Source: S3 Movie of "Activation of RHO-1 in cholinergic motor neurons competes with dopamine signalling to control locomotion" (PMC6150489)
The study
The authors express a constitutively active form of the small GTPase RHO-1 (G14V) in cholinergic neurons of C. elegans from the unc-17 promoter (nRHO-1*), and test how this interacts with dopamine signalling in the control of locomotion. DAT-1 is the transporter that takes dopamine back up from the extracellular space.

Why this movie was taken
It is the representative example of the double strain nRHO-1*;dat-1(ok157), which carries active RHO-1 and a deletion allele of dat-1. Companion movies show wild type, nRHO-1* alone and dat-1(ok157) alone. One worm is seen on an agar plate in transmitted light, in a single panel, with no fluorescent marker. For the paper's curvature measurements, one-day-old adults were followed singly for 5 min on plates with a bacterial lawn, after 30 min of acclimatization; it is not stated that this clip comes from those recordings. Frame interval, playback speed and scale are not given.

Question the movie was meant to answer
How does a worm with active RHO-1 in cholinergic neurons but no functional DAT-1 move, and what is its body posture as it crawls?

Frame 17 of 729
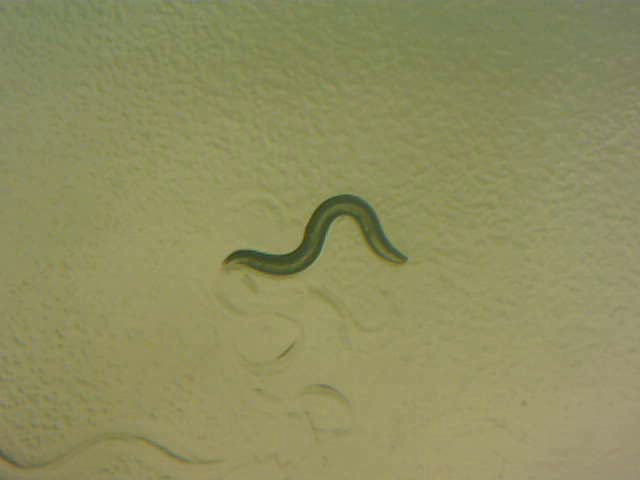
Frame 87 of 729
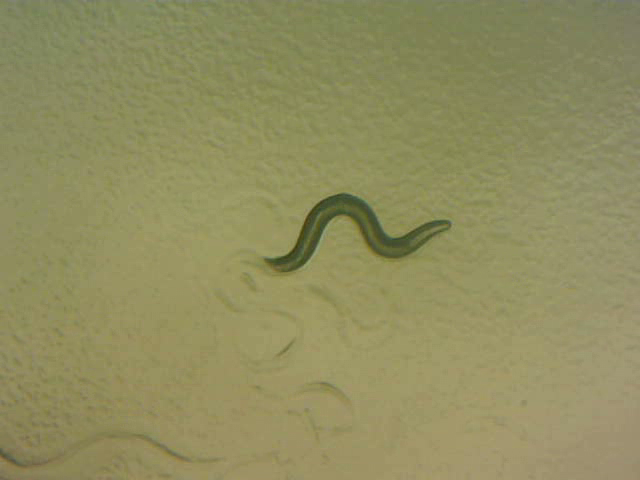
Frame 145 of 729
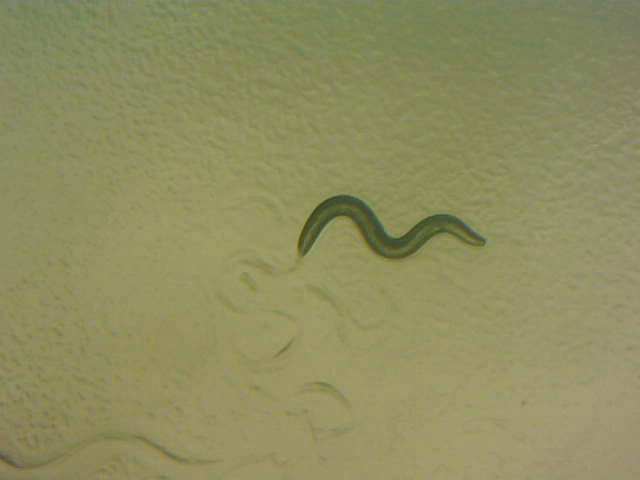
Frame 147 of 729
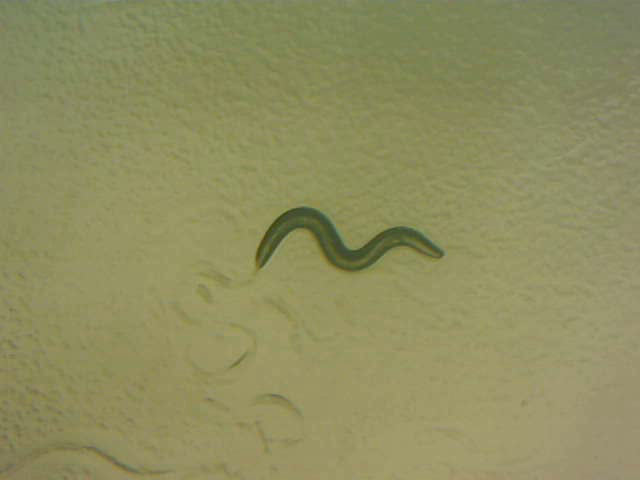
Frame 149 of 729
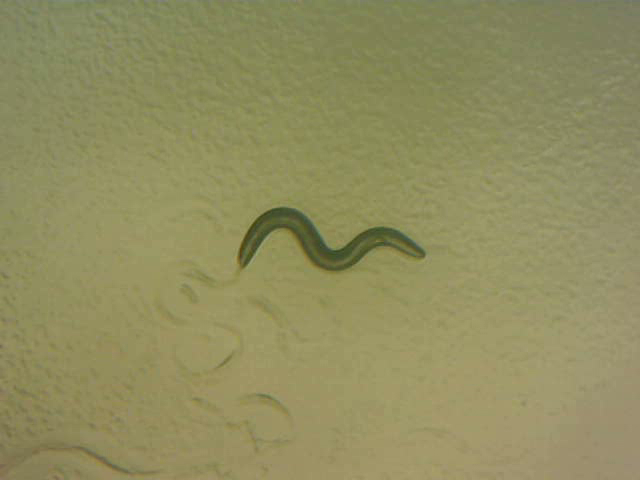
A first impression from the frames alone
Head casts recur at a nearly constant interval, about ten times faster than the body wave and also during a stall. Seen: peaks within each series listed in the notes (27/51/73; 275/293/307; 355/373/397/419; 491/511/533; 593/609/629; 681/699/717) are about 14-24 frames apart, mostly near 20. Successive deep bends on one side are roughly 200 frames apart. The final series keeps about the same interval although the tail scarcely advances. Inference: a head oscillator may run largely independently of the slow trunk cycle, so slow crawling would mean more casts per bend rather than a slower head rhythm. Known: wild-type head casts are nested in the crawling cycle, so nesting itself is expected. The possible novelty is that the interval is preserved while the trunk slows in a strain with altered dopamine and RHO-1 signalling.

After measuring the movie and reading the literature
Head keeps casting while slow body wave lags
In the one slow, deep-bending double-mutant worm filmed, the head makes about eight to ten quick swings per slow body wave and goes on swinging through a pause, but a clock-like interval is not shown, and a similar arrangement is already described.

Three tests this idea needs are missing: casts were not tested for preferred phases of the trunk cycle, genotypes were not compared at equal trunk period, and the frame rate is unknown. The noise tests of a constant interval came out against it.

A crawling worm passes bends from neck to tail while its head can make quicker swings that die out behind the neck. In the single nRHO-1*;dat-1 worm of S3 these swings are real: they are visible by eye and in the curvature map, where they appear limited to about the front fifth. Stage moves do not produce them. Depending on the detector, 25 to 30 casts occur in 728 frames, while the trunk wave takes about 241 frames, so about 8-10 casts fit each wave.

The constant interval is not established. Intervals span 12-40 frames and are no tighter than filtered noise (p=0.08 to 0.50). A spectral excess at 19 frames supports a preferred time scale, but dat-1 has a comparable excess at 11.5 frames. Slow movement seemed to lengthen intervals (rho=-0.38, nominal p=0.044), but that detector missed a cast in the pause, and wild type and dat-1 show no such relation. In the clearest pause, frames 225-247, two swings are 22 frames apart. The reader's final series mostly preceded the stop, which began after frame 705. So casting through a pause is seen; independence from speed is neither shown nor excluded.

The tenfold ratio appears in 0 of 3 measurable comparison movies: wild type, dat-1 and dopamine-treated nRHO-1* have about 2-2.5 fast peaks per wave. Wild type and dat-1 nevertheless have a similar count per frame, which fits a longer wave containing more casts, though the filter may favour this. Dopamine-treated nRHO-1* has a slow trunk but few casts, against a simple rule; it also moves back and forth. The nRHO-1* parent and dop-1 triple coil and could not be measured.

The source paper, in the passages and Figs 1-2 that I opened, reports curvature, dispersal and paralysis, with head movement only a reason to measure at the hip. Figs 3-7 and S1 Table were not opened. Kaplan et al. already describe head-casts nested in body bends, more of them when bends slow, from separable oscillators.

Verdict: one worm, a new genotype for a known arrangement. Neuronal origin and genotype effect are untested.

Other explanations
(1) Head clock with an interval independent of speed: about 0.12. For: spectral excess at 19 frames; the one in-stall interval is 22 frames. Against: interval spread matches noise nulls, local period drifts 17-33 frames, fragile negative speed correlation.
(2) Genotype-specific enlargement of casting by RHO-1/dopamine: about 0.10, can coexist with the best explanation. For: band amplitude 20.0 deg against 10.7 (WT), 12.4 (dat-1), 7.9 (S7). Against: one clip per genotype, confounded by posture and slow trunk; parent not measurable. One short stretch in a folder I take to be S6 (647-723, decoded before this session, matched by number only) shows fast swings at one end, head end not verified.
(3) Tracking, stage or splice artefact: <0.02.
(4) Casts mechanically coupled to steps of advance: cannot tell; correlation peak 0.25, low coherence.

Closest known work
PMC7014571 (Kaplan et al. 2020), opened in passages. Same: fast non-propagating head-casts (~1 Hz) in slower (~0.5 Hz) body bends; longer bend cycles (RIB inhibition, oxygen downshift, dwelling, ventral-cord cholinergic inhibition) come with more casts; SMD and DB can oscillate independently. Left as new: only the occurrence in one nRHO-1*;dat-1 worm, at about 8-10 casts per cycle; that ratio was not seen in the passages read. Their cholinergic neurons were inhibited, here RHO-1 activates them.
Abstract openings only: PMC8560089, PMC4854516, PMC6010301, PMC3374838, PMC3046162; none describes this case in the opening.

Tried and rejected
Autocorrelation as proof of a clock (p=0.28). Interval CV with two detectors (p=0.08, 0.50). Interval against speed: nominal in S3 only, dependent on a missed cast at 247, absent in WT and dat-1. Cast-to-advance coupling: weak. Midlines in the loopy S5, S6, S8 folders: 8-19% of frames usable. S5 and S6 folders were already in the sandbox and are not counted as opened. Two tracking runs gave no output and were rewritten. An earlier draft of this report said casts slow in pauses and are one-sided; both were withdrawn as not established.

